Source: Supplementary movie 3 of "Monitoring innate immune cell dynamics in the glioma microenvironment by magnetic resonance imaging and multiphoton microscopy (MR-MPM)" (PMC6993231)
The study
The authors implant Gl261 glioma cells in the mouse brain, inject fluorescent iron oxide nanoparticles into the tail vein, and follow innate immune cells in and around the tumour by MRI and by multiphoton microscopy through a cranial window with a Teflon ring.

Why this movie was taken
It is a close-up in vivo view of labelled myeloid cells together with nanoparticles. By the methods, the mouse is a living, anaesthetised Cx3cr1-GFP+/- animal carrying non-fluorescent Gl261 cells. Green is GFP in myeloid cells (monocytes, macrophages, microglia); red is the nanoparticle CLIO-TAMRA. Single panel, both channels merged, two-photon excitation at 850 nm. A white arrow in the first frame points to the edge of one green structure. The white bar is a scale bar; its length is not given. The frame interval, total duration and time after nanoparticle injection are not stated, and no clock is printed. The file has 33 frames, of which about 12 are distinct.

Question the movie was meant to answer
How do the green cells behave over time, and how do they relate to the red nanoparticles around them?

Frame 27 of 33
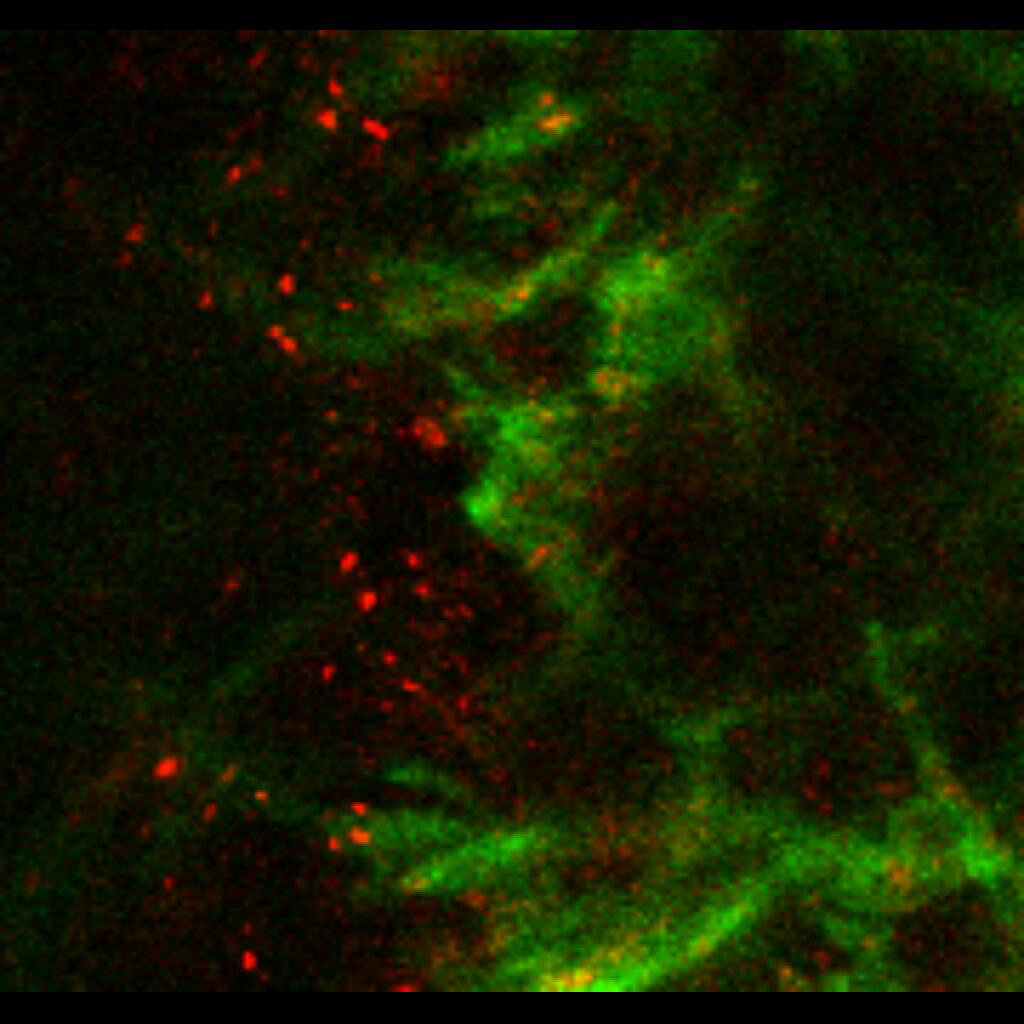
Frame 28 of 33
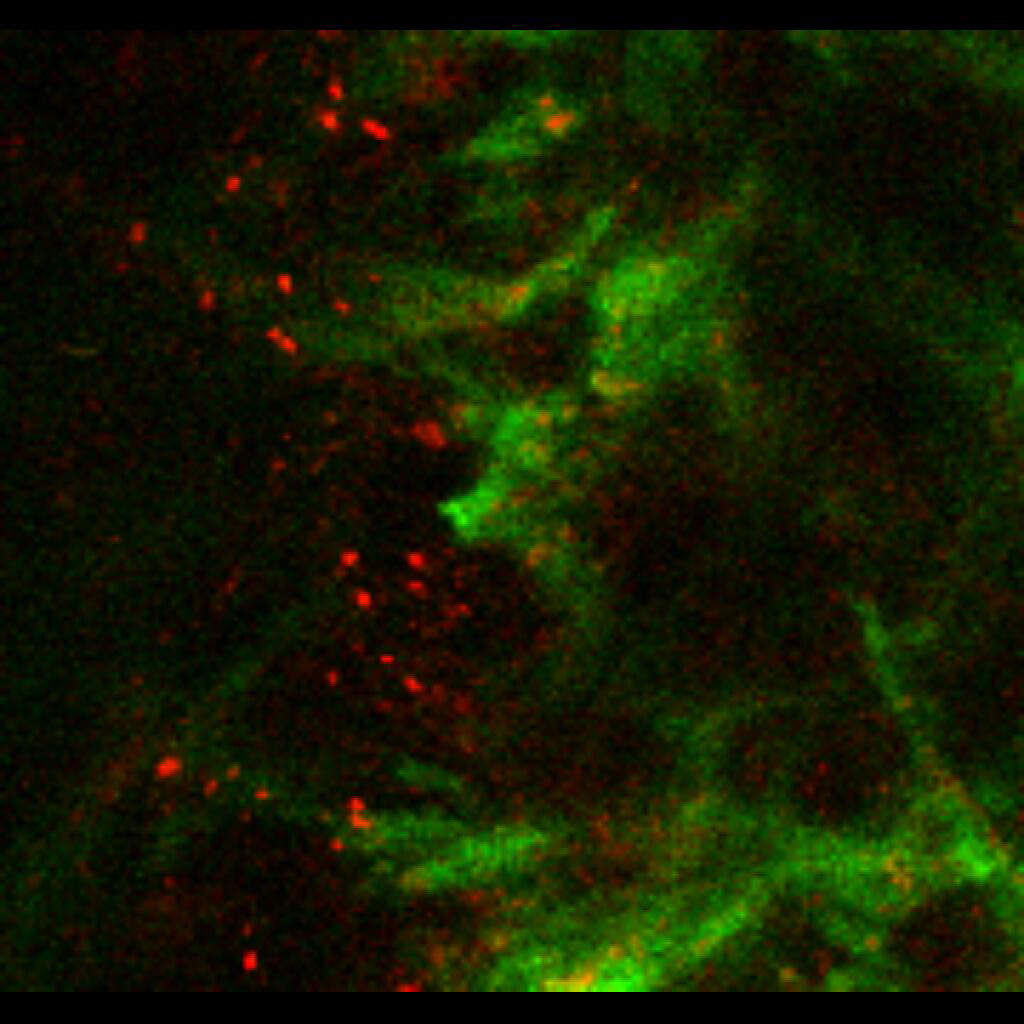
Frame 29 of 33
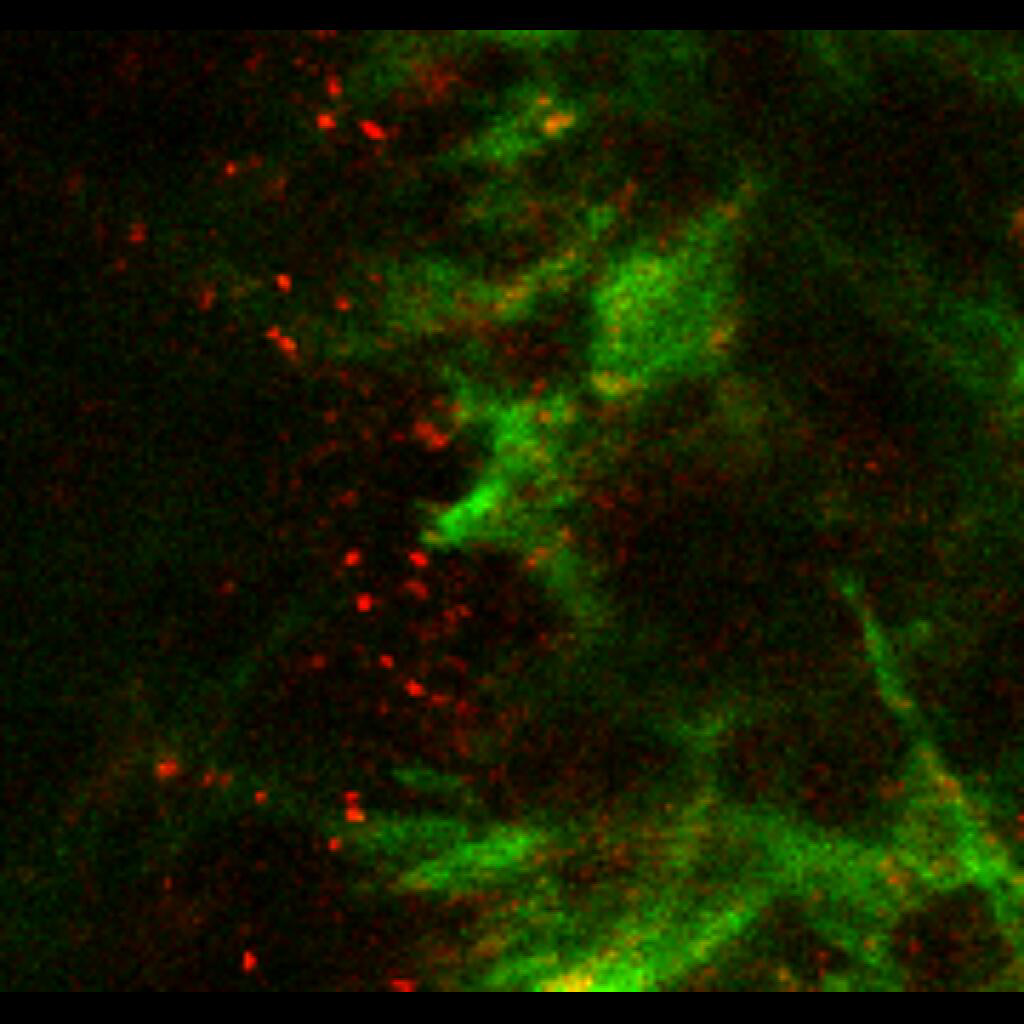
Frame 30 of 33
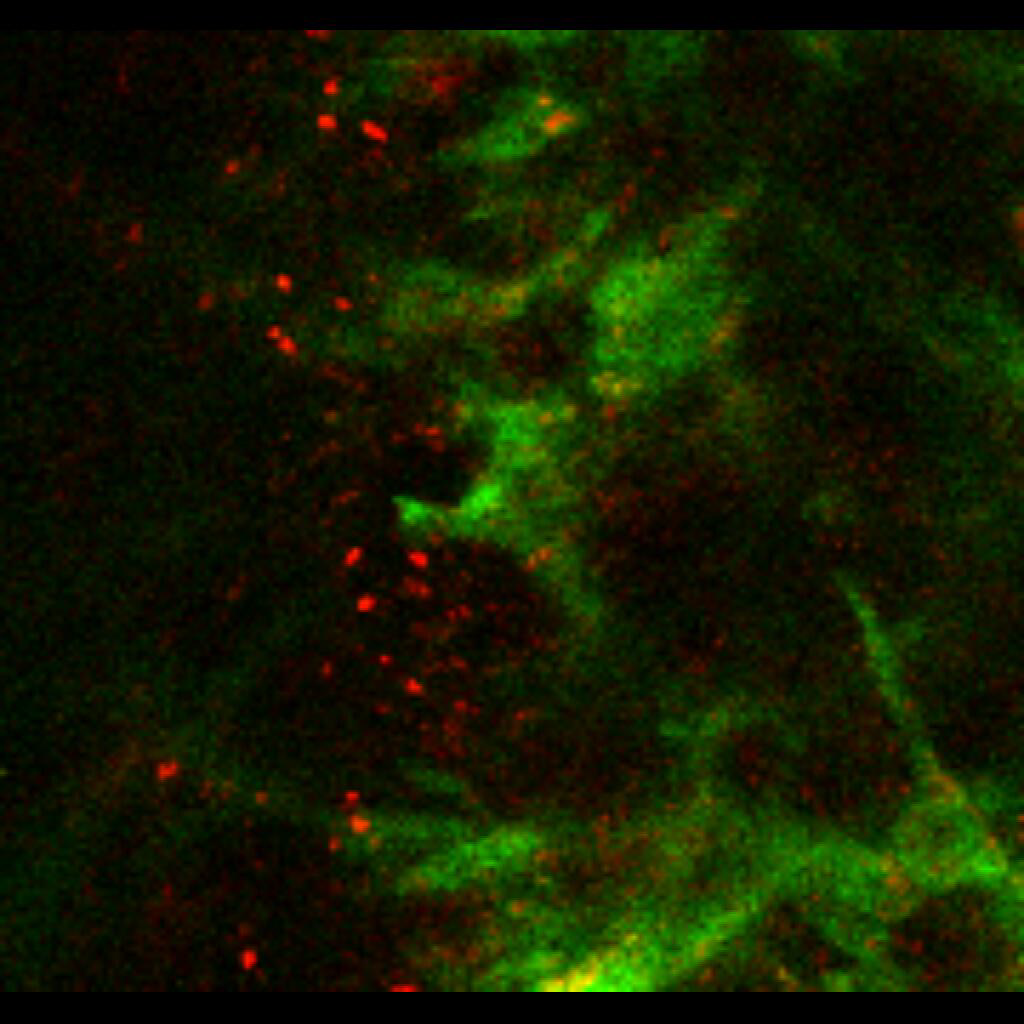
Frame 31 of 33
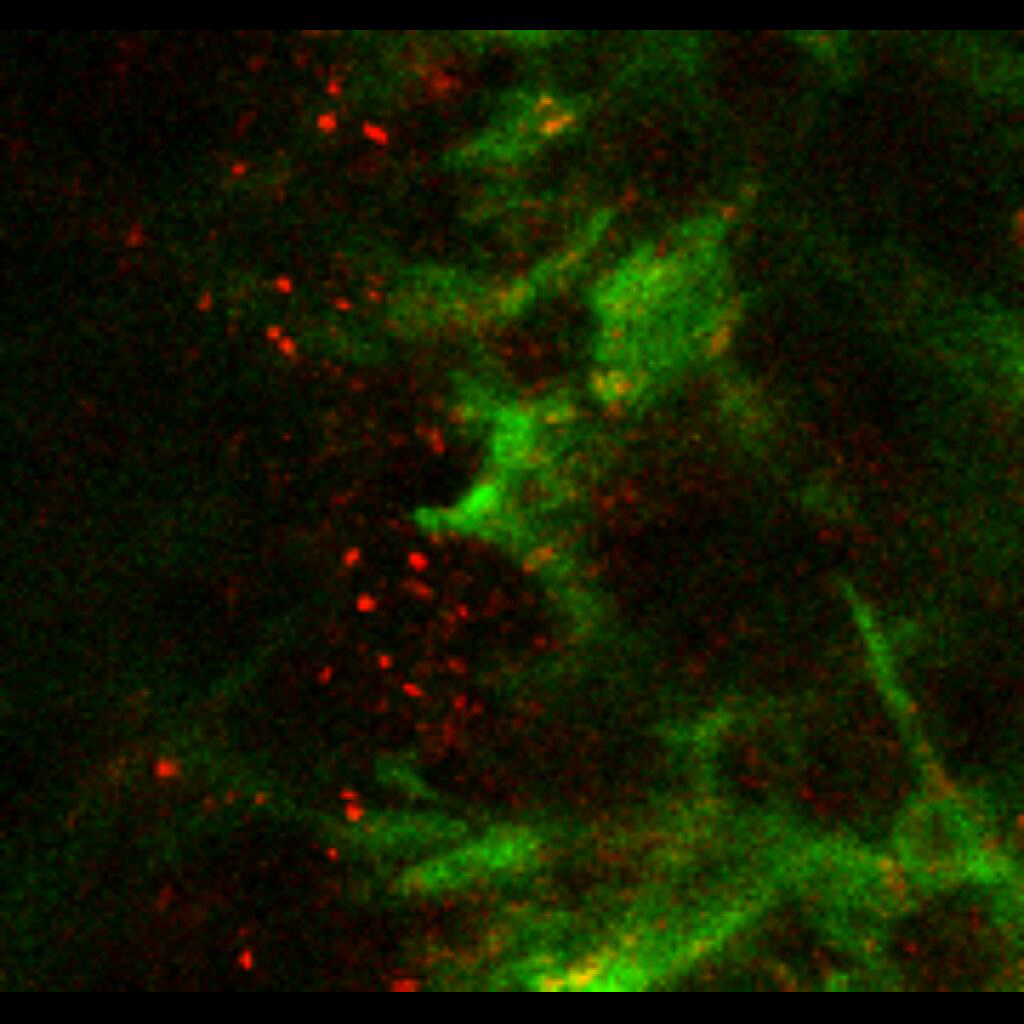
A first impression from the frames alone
An anchored myeloid cell extends, forks, redirects and withdraws a bright protrusion. Seen: GFP concentrates at the margin in frame 27. The edge advances in 28, forks in 29, and in 30 becomes a pointed tip on a thinner neck. It shortens in 31-32 and is almost smooth in 33, while the cell body and nearest CLIO-TAMRA clusters stay nearly in place. The new tip lies where the faint upper prong was, and the lower prong is lost. Known: myeloid processes extend and retract by actin remodelling. Inference: one branch wins while its sister is withdrawn, which is probing rather than migration. The cell was quiet in the earlier distinct images, so the probing looks episodic. The authors' arrow marks this edge, so the extension itself is probably not new to them. The branch switch is the less obvious part.

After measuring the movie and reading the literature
Cell arm probes, but movie and figure disagree
One immune cell beside a vessel in a mouse brain tumour pushes out a short, briefly forked arm and pulls it back while staying in place, but the authors' own figure shows the same pictures in the opposite order from their movie, so which shape came first, and whether a particle was picked up or left behind, cannot be told.

Three tests that the full claim needs cannot be run here: a z-stack, original acquisition times, and a count over more cells. Everything below is one event in one cell.

The event is real. A GFP-positive cell at the edge of a large dark band, apparently a vessel, keeps a blunt margin, sends out an arm and takes it back. The tip moves from x = 470 in frame 26 to 397 in frame 30 and back to 463 in frame 33, while neighbours shift 6 px or less per axis. No other structure in the field makes a comparable transient. Two prongs are separate in 1 of 12 distinct images, frame 29; frame 28 is already notched. In frame 30 the bright tip sits at the upper position. The lower zone brightens again in frame 31, so one prong winning is not cleanly separated from the two merging.

A tilted process crossing focus is possible. The soma, lower band and clusters change brightness in different directions, so focus was not perfectly fixed. The stepwise advance and return still make true extension likelier. Probing by an anchored cell is inference; actin, cause and cell type are untested, and 'episodic' rests on one event.

The direction of time is the main problem. Figure S1c shows the same event, but its six panels match movie frames 33, 32, 31, 30, 29 and about 26, by eye. One of the two is reversed. Extension followed by withdrawal reads alike either way. The branch choice does not: in figure order a single arm becomes forked and is withdrawn. Red falls along this movie and along movies 1 and 2, which favours movie order only weakly, because here the fall is uneven across the field and stepped, unlike simple bleaching.

The conflict also touches the claim that protrusions 'seemed to actively engulf free NP'. A weak red spot at the lower prong is left outside in movie order and disappears in figure order. It barely exceeds local background. Red in the cell relative to the field stays at 1.70-1.85 throughout. Capture is therefore not shown, nor excluded for a single particle.

The fork recurs in 0 of 2 other movies; movie 2 has one vessel-side cell with changing processes, by eye. Withdrawn claw-like processes are known in activated microglia (PMC7250868), and scanning protrusions in sessile skin macrophages (PMC4961461). The protrusion is thus in the source paper and of a known kind. What remains is a narrow caution: the branch switch and the capture reading both depend on an unresolved image order.

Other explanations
1. A fixed tilted process passing through focus: about 10%. For: one plane, no z-stack available; soma, lower band and clusters change brightness in different directions. Against: the tip moves stepwise out and back, and no other structure in the field shows a comparable transient. A local tilt is not excluded.
2. Drift or motion artefact: under 3%. Against: registration.
3. The prongs merge or swing rather than one winning: about equal to the branch-switch reading. For: lower-zone GFP is 77 in 30 and 109 in 31. Against: a dim gap separates them in 29.
4. Active engulfment of a free particle (authors' reading): about 15% as an addition. For: in FIGURE order a weak spot is free (33, 32), touches the arm (31-29) and is gone by 28-27. Against: in movie order it appears with the arm and is left outside; red in the cell relative to the whole field stays flat at 1.70-1.85 in all 11 images, so no gain in either order. A single small particle could escape that measure. Total red in the cell mask does rise (438-513 to 498-564 thousand), but with mask area.
5. Migration: under 5%; the tip returns.
6. A second overlapping cell supplying one prong: about 5%; not excluded in one plane.

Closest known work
Nearest: PMC6993231 (source, opened): the same event, read as apparent particle engulfment. Left as new: the fork, the order conflict between figure and movie, and no measurable red gain.
Nearest independent: PMC7250868 (opened, passages): activated Cx3cr1-GFP microglia in spinal cord slices extend and retract processes and form claw-like phagocytic cups, one forming and retracting over about 4 min; branch formation and withdrawal are part of its length measure. Same: claw-like or branched end that is withdrawn. Differs: slice, nerve injury, no tumour or nanoparticles.
PMC4961461 (opened, passages): low-motility skin perivascular macrophages with scanning protrusions that capture blood-borne dextran. Differs: skin, protrusions shown inside the lumen, uptake shown.
PMC6323850 (opened, passages): velocity of CX3CR1-GFP somas and processes in brain metastasis; no fork resolution in the passages read.
PMC6513965 and PMC5946803: search abstracts only. PMC4968048: not available.

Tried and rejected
Drift, held frames and display changes do not make the arm. Uptake as a cell-wide red gain: none relative to the field, 1.70-1.85 throughout. Red spot at the prong: not clearly above local windows. Bleaching as an arrow of time: inconclusive, because the red fall is uneven across the field and stepped at frame 27. Movies 1 and 2 show upward red steps at matching frames (25, 48-50, 67), which looks like an encoding effect, so small stepwise intensity changes in these files should not be trusted. Length scale: bar 76 px with no stated length, so no speed given. The unit of the figure's time labels is unclear and was not used. Panels could not be loaded for numerical matching, so matching is by eye. Registration first failed on a software option.

